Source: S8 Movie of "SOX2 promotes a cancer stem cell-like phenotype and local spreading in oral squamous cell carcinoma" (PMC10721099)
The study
The authors measure cancer stem cell marker genes in tumour core, close margin and distant margin tissue from patients, then transiently knock down SOX2 with siRNA in two human tongue carcinoma cell lines, CAL27 and SCC15, and test migration, anchorage-independent growth and cisplatin response.

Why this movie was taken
It belongs to the 3D tumour spheroid assay and shows SCC15 cells transfected with SOX2 siRNA; a companion movie shows SCC15 with negative control siRNA. Cells were seeded at 15,000 per mL in ultra-low attachment plates in sphere medium, at 37°C and 5% CO2. Single greyscale transmitted-light panel, no fluorescent marker, 10x magnification, time lapse over 6 days; frame interval not stated and no clock printed. Scale bar 100 µm. The paper does not say what the sheet-like area with a ragged edge at the right of the first frame is.

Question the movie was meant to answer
When SCC15 cells with SOX2 knocked down are kept without attachment for 6 days, do they assemble into spheroids, and if so how many and how large?

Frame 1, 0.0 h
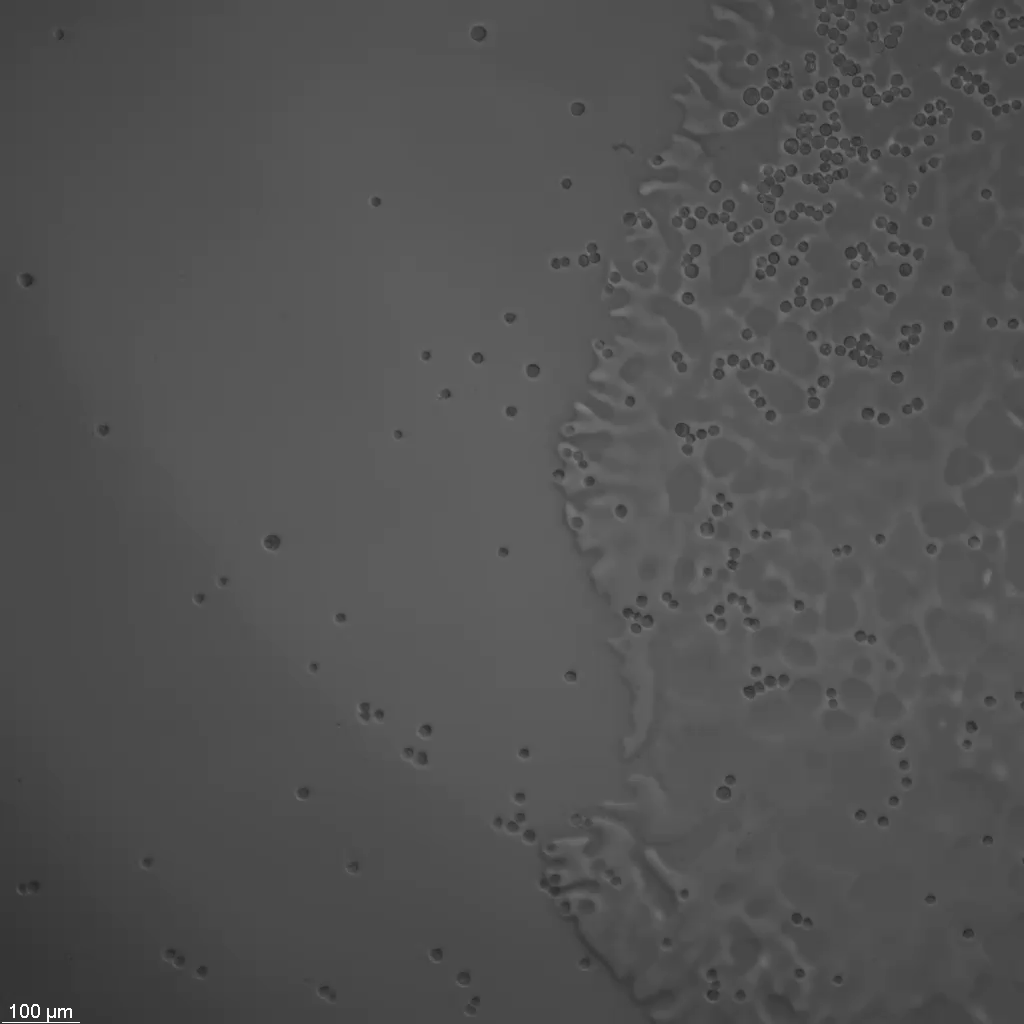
The SCC15 cells, a human tongue carcinoma line, have just lost their anchorage: on a surface that gives integrins little to grip, they sit as round, unspread bodies mostly about 10–17 µm across. Most are single or in pairs, short chains and small patches. Even in the fullest patches each cell keeps its own outline, so these are contacts made by settling or incomplete dissociation, not compacted spheroids.

In mammary epithelial and carcinoma lines, detached cells first aggregate loosely, then compact into tight balls, and both steps depend on E-cadherin and actin (PMC6361217). Cells that cannot cope without matrix die by anoikis, while a stem-like fraction can survive and divide. SOX2 is a transcription factor tied to that self-renewing state, and siRNA has been used here to lower it; in other head and neck carcinoma lines, CAL27 and FaDu, SOX2 siRNA impaired tumoursphere formation (PMC6689034). Because the knockdown is transient, SOX2 may recover within six days. The test is whether these cells still assemble, survive and grow, and any deficit must be judged against the control siRNA movie.

The cells are unevenly spread, densest on the ragged-edged sheet. Its identity is not stated; it shows no clear cell borders or nuclei, so it is probably a wrinkled or partly lifted surface coating. Local crowding there could favour aggregation regardless of SOX2.

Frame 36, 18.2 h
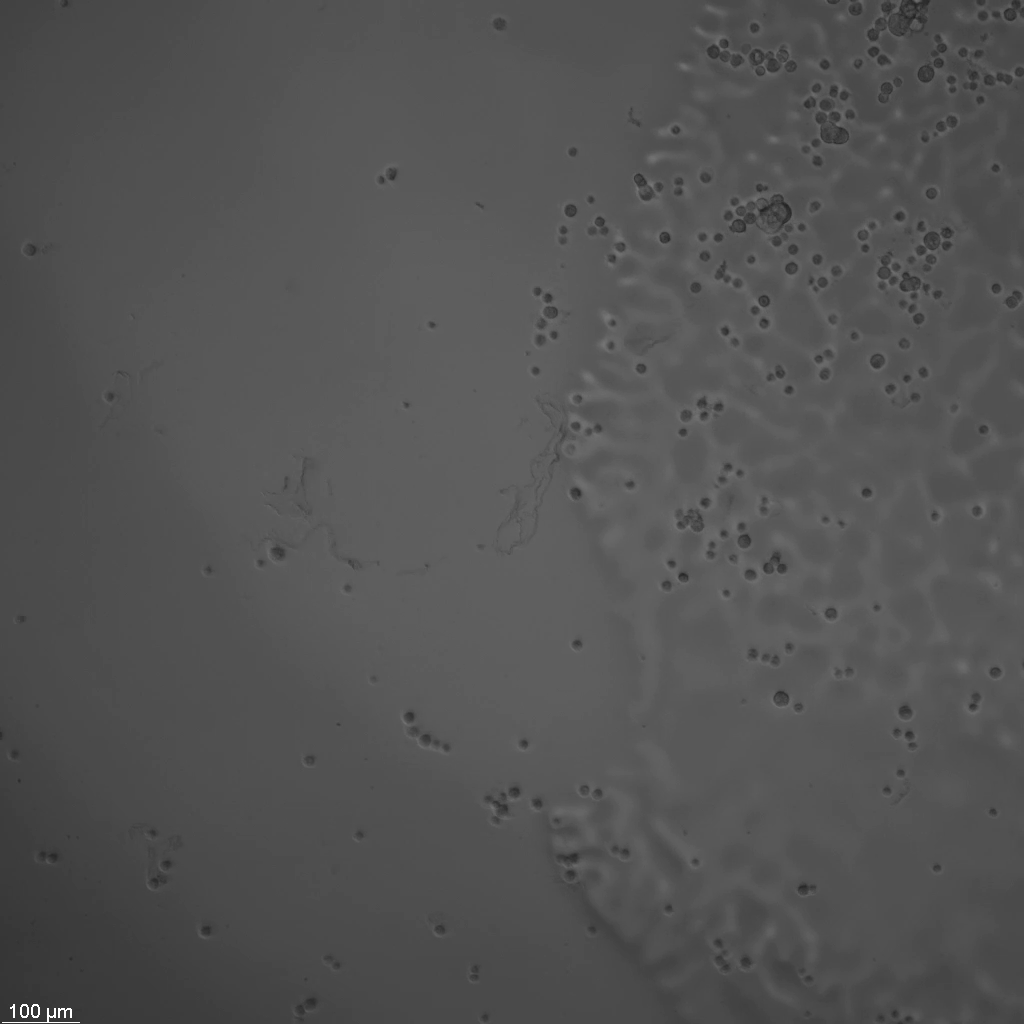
A few SCC15 cells have moved from touching to adhering, but only where neighbours were already crowded. In the densest region a loose group had piled together by about 6 h and drawn into a dark core by 12 h. At about 16 h a separate smooth body roughly 23 µm wide still lay beside it; by 17.2 h the two touch, and at 18.2 h they are joining into one knot roughly 40 µm across. This is fusion of two small aggregates, which fits cadherin junctions forming and actomyosin tightening the contacts, though neither is labelled.

Most cells remain round singles or loose groups, so assembly is partial. Singles that keep their place become about a sixth narrower, their median falling from about 13 to 11 µm. Lost volume, from stress or early death, or further rounding of slightly flattened cells could cause this. Gathering of existing cells explains the knot without proliferation; whether SOX2 loss limits it needs the control movie.

Cells and whole groups have drifted across the ragged sheet while its pattern stayed put, so they are not firmly anchored to it. This strengthens the view that it is part of the substrate rather than a cell layer.

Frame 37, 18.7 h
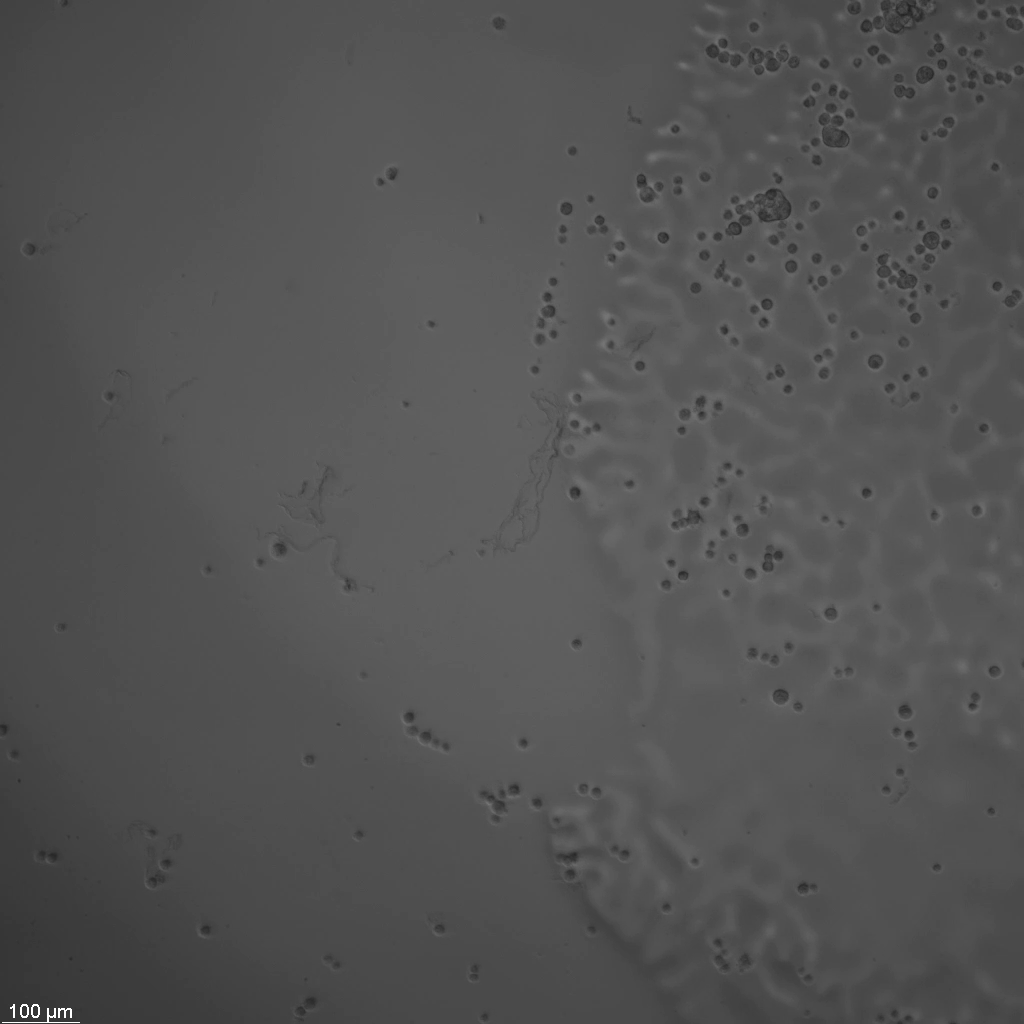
Over this half hour the SCC15 knot completes the fusion that was under way: the body that reached it at about 17 h is drawn in, and the two now share one bumpy outline about 40 µm wide, with internal boundaries still visible. Near it, a two-lobed cluster has become a single oval body about 35 µm long with a smoother outline. Surface smoothing within half an hour is what tension along a shared cell boundary would produce, with junctions probably strengthening behind it. A body turning over in the medium could give a similar look, so one step is weak evidence for the oval.

Elsewhere, single cells stay round and separate. Small groups such as the file beside the ragged sheet only shuffle by about a cell width, which shows loose contacts rather than directed crawling. One body in that file, about 18 µm wide, shows a faint internal seam, so it may be two overlapping cells. Fine strands among the sparse cells shift and refold, with a cell or two alongside; they may be coating fragments or DNA from dead cells. No completed division or clear cell death is visible.

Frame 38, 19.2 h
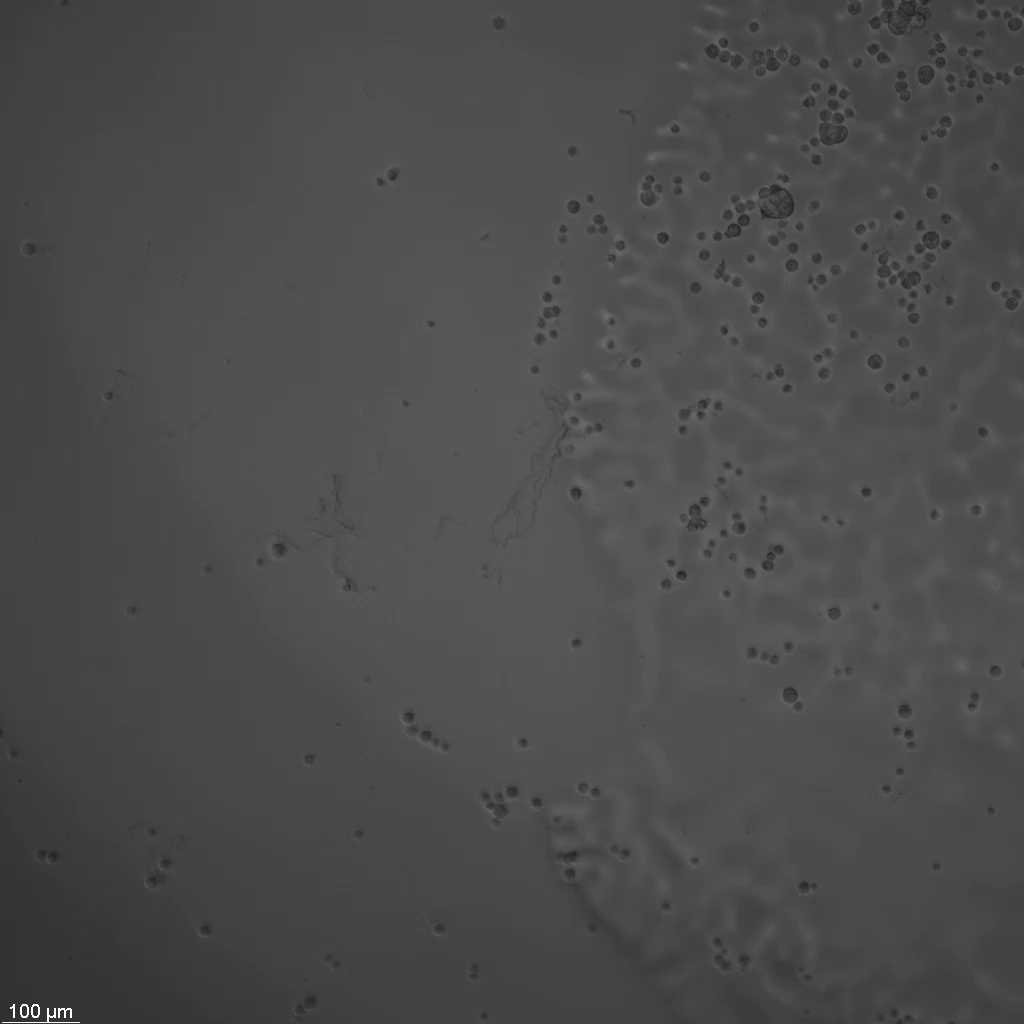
The crowded knot of SCC15 cells is still compacting after its fusion. Its bumpy margin has drawn into a rounder body at roughly the same 40–45 µm width, so its cells are tightening existing contacts, probably through cortical tension and cadherin junctions, rather than visibly adding neighbours. The oval body nearby shows separate lobes again, so the smoothing I described at 18.7 h was at least partly the body turning over, not stable fusion.

In the file beside the ragged sheet, the seamed body now resolves into two touching cells, each about 13–14 µm. Because a boundary was already visible at 18.7 h, two overlapping cells sliding apart is the simpler reading. Their combined volume would also suit a division completed without anchorage, but no rounded mitotic cell or cleavage furrow was caught.

A small clump among the mid-field cells keeps a ragged, grainy outline after rearranging, possibly blebbing, dying cells or debris. Most other cells remain round and separate, so compaction is still confined to a few crowded sites.

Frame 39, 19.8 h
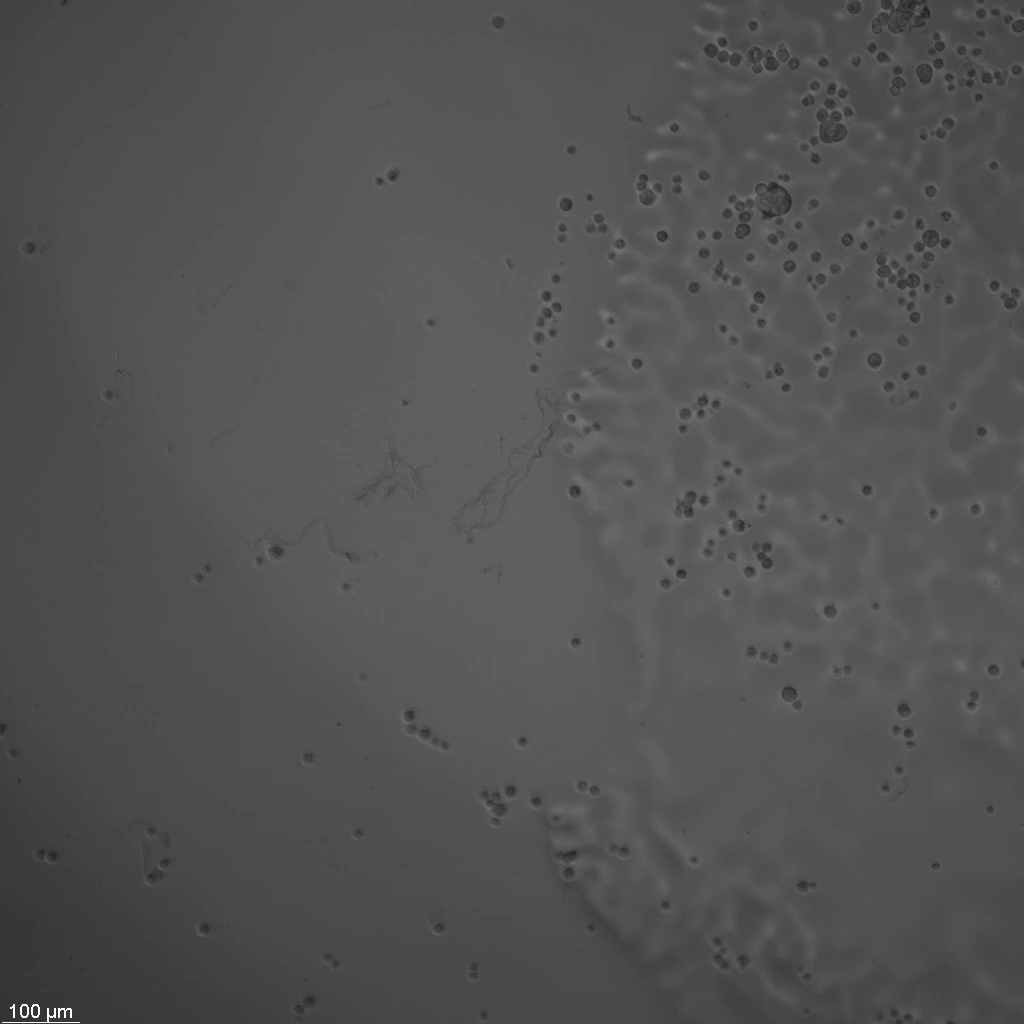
The SCC15 cells remain in loose contact at most sites, with no clear gain in compaction. At the edge of the largest knot, a pale round cell that has rested there since about 18.2 h stands out as a separate lobe. It has touched the knot for over an hour without being drawn in, so contact alone is not enough for incorporation. The nearby oval body looks smoother again, which fits tumbling better than steady fusion.

In the file beside the ragged sheet, the two similar cells sit slightly farther apart, which still fits cells sliding past each other better than daughters held together. The mid-field clump has turned and shifted about a cell diameter, keeping its grainy fringe, so that material is attached, probably blebs or debris.

The medium moves loose things much farther than the cells move themselves. A branched strand now lies roughly 100 µm from where it was, while nearby single cells barely moved, so such strands are probably loose material and not cell processes. On the open ground one round cell has travelled several hundred micrometres since 18.2 h and now touches a resident single; at about 3 µm per minute, flow is likelier than crawling.

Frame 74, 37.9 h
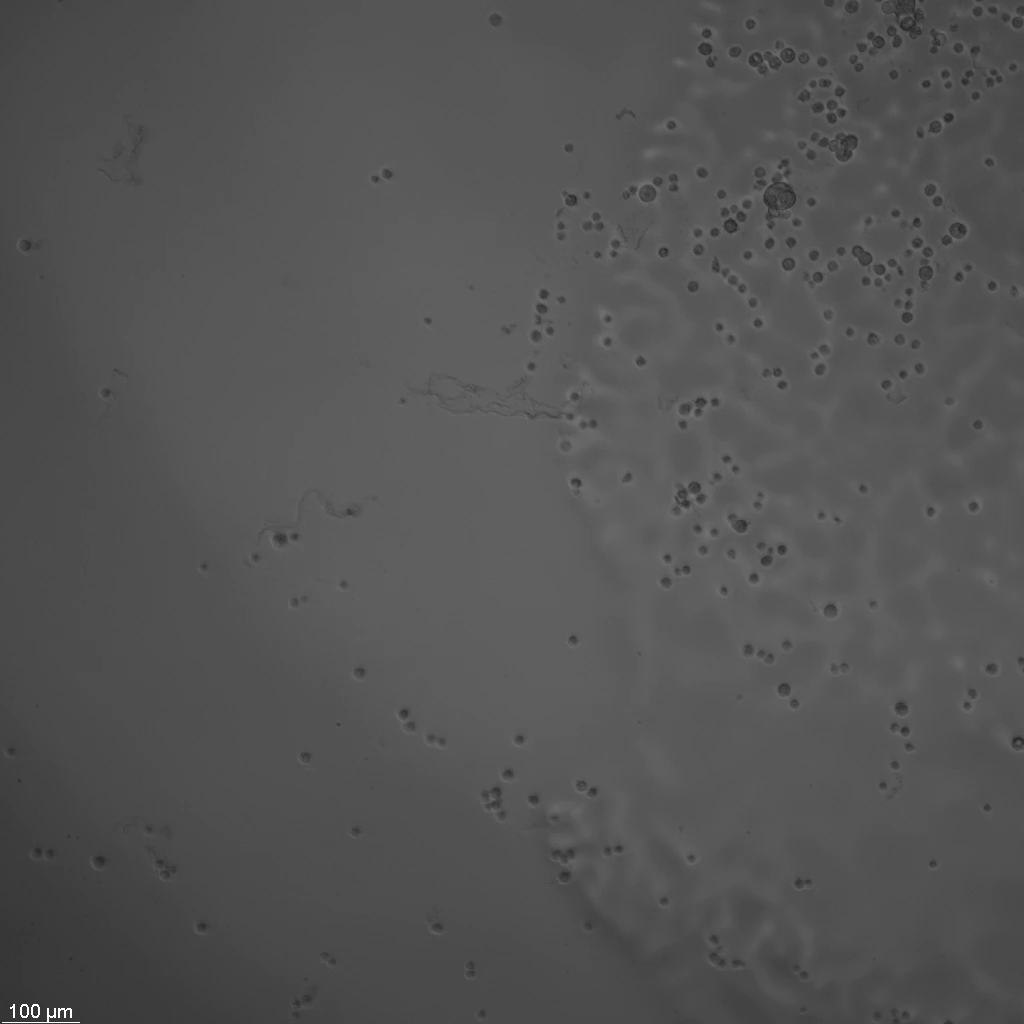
Over these 18 h the SCC15 cells persist mostly as round singles and loose groups, with no net growth of spheroids. Tracked singles barely change in width, so the narrowing of the first day has stopped; whether they are alive cannot be read from their outlines. The largest knot carried side lobes until about 29 h, peaking near 43 µm, then rounded to a smoother body about 40 µm wide. Cortical tension probably drew its surface in, though lobe cells could have left or turned out of view. The nearby oval body has instead opened into separate round lobes, so its earlier smoothness did not mark stable compaction. A five-cell chain on the open side has parted into pairs, again showing weak adhesion.

The file beside the ragged sheet keeps about the same cell number, so no expansion follows the pair seen at 19.2 h. Low proliferation or division balanced by loss would both fit; SOX2's contribution needs the control.

I called the strands loose at 19.8 h, but the longest swung about one end that stayed at the sheet margin, so it is tethered there, probably substrate or matrix debris moved by fluid.

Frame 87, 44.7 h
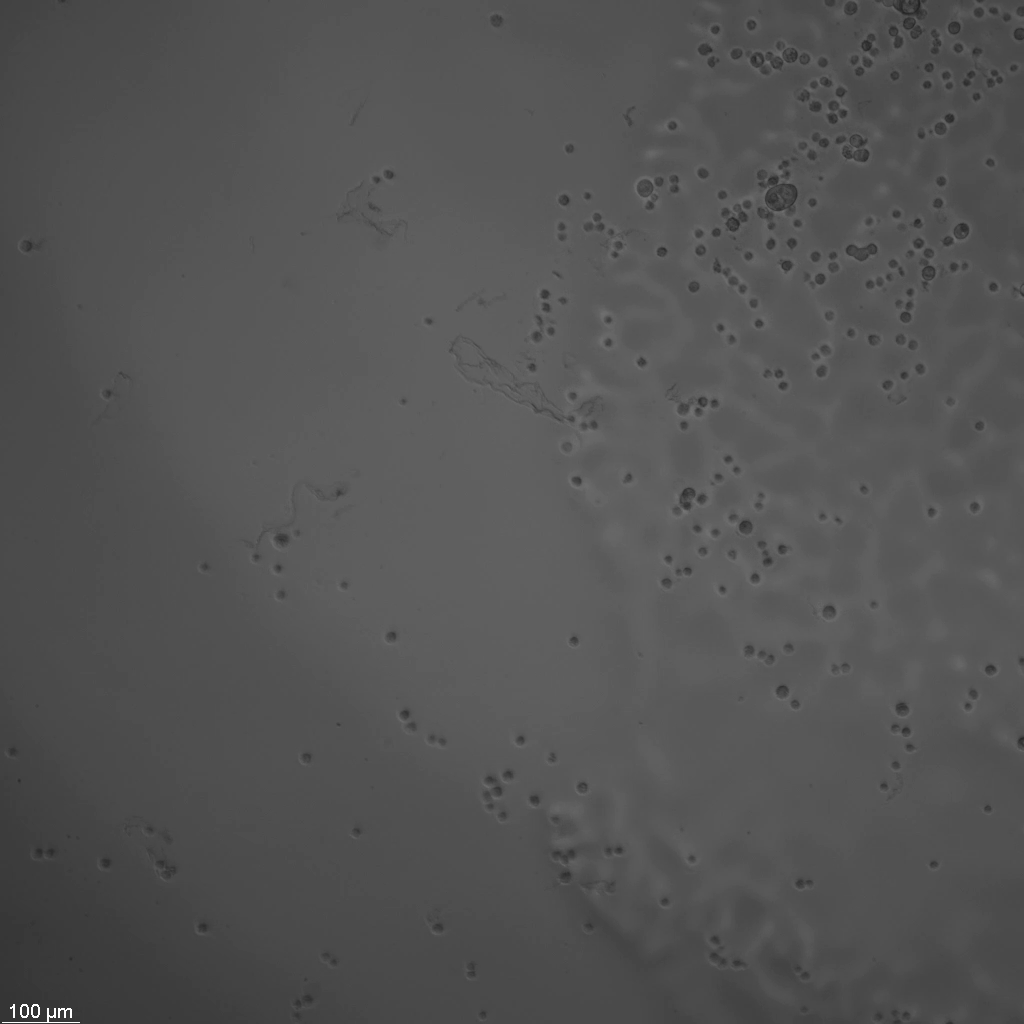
The SCC15 cells make a second, small round of contacts, now at sites away from the largest knot. Beside the densest region, a two-lobed body takes up a third cell that touches it by about 44 h, and the three now share one outline about 40 µm long. This is recruitment of a neighbour, not growth. In the mid-field group, a round cell moves down onto a loose set of lobes between about 42.6 and 43.7 h, leaving a lobed body about 20 µm long in which separate cells still show. Its neighbour had already rounded by about 40 h. The likely mechanism is cadherin contact followed by cortical tightening, so these transfected cells can still cohere, slowly and locally. Recovering SOX2 is possible, but nothing here measures it.

The largest knot is about 38 µm wide, while the cluster just above it has loosened further into separate round cells. On the open side, one cell of a touching pair leaves its partner, with no obvious rise in cell number. Rearrangement therefore explains the new bodies better than proliferation.

A strand tangle travelled over 300 µm within about an hour while nearby cells barely moved, so this one is free debris.

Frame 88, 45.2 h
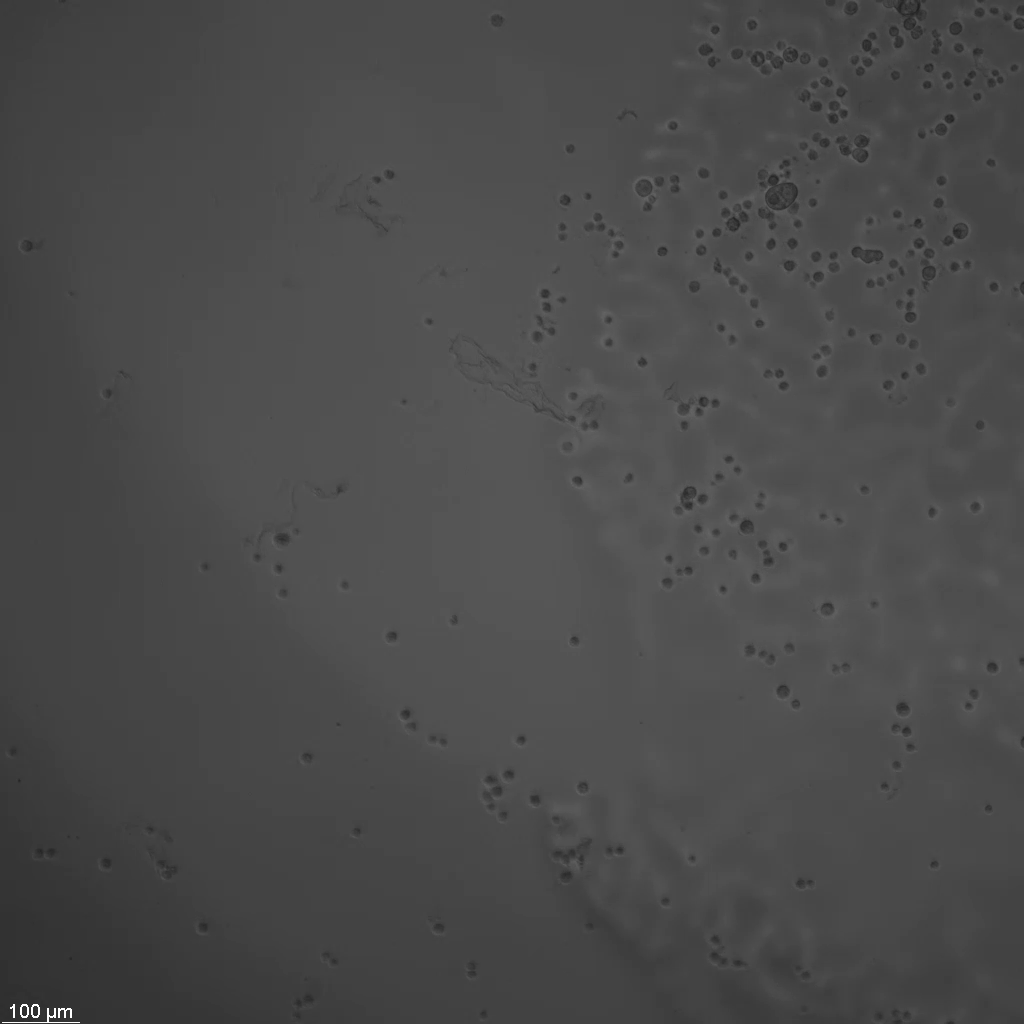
The SCC15 clusters hold their shape or loosen slightly over this half hour rather than compacting further. The largest knot is unchanged: it keeps a smooth oval outline about 38 µm wide, with the same two large internal boundaries it showed from about 43.7 h, so its cells cohere without merging into one body. Beside the densest region, the chain of three keeps its length, but one end cell looks pinched off from the other two, so these contacts are still weak or the chain has turned. The mid-field body also still shows its separate cells, with a round one resting on smaller dark neighbours, so it is touching rather than compacted.

A grainy body about the size of one cell now lies in previously empty open ground. No parent cell is nearby, but half an hour earlier a similar body lay roughly 220 µm away, close to the pair that had just lost a cell. It probably drifted in and may be that cell, possibly dying; it is not evidence of growth. Most other cells stay round and separate.

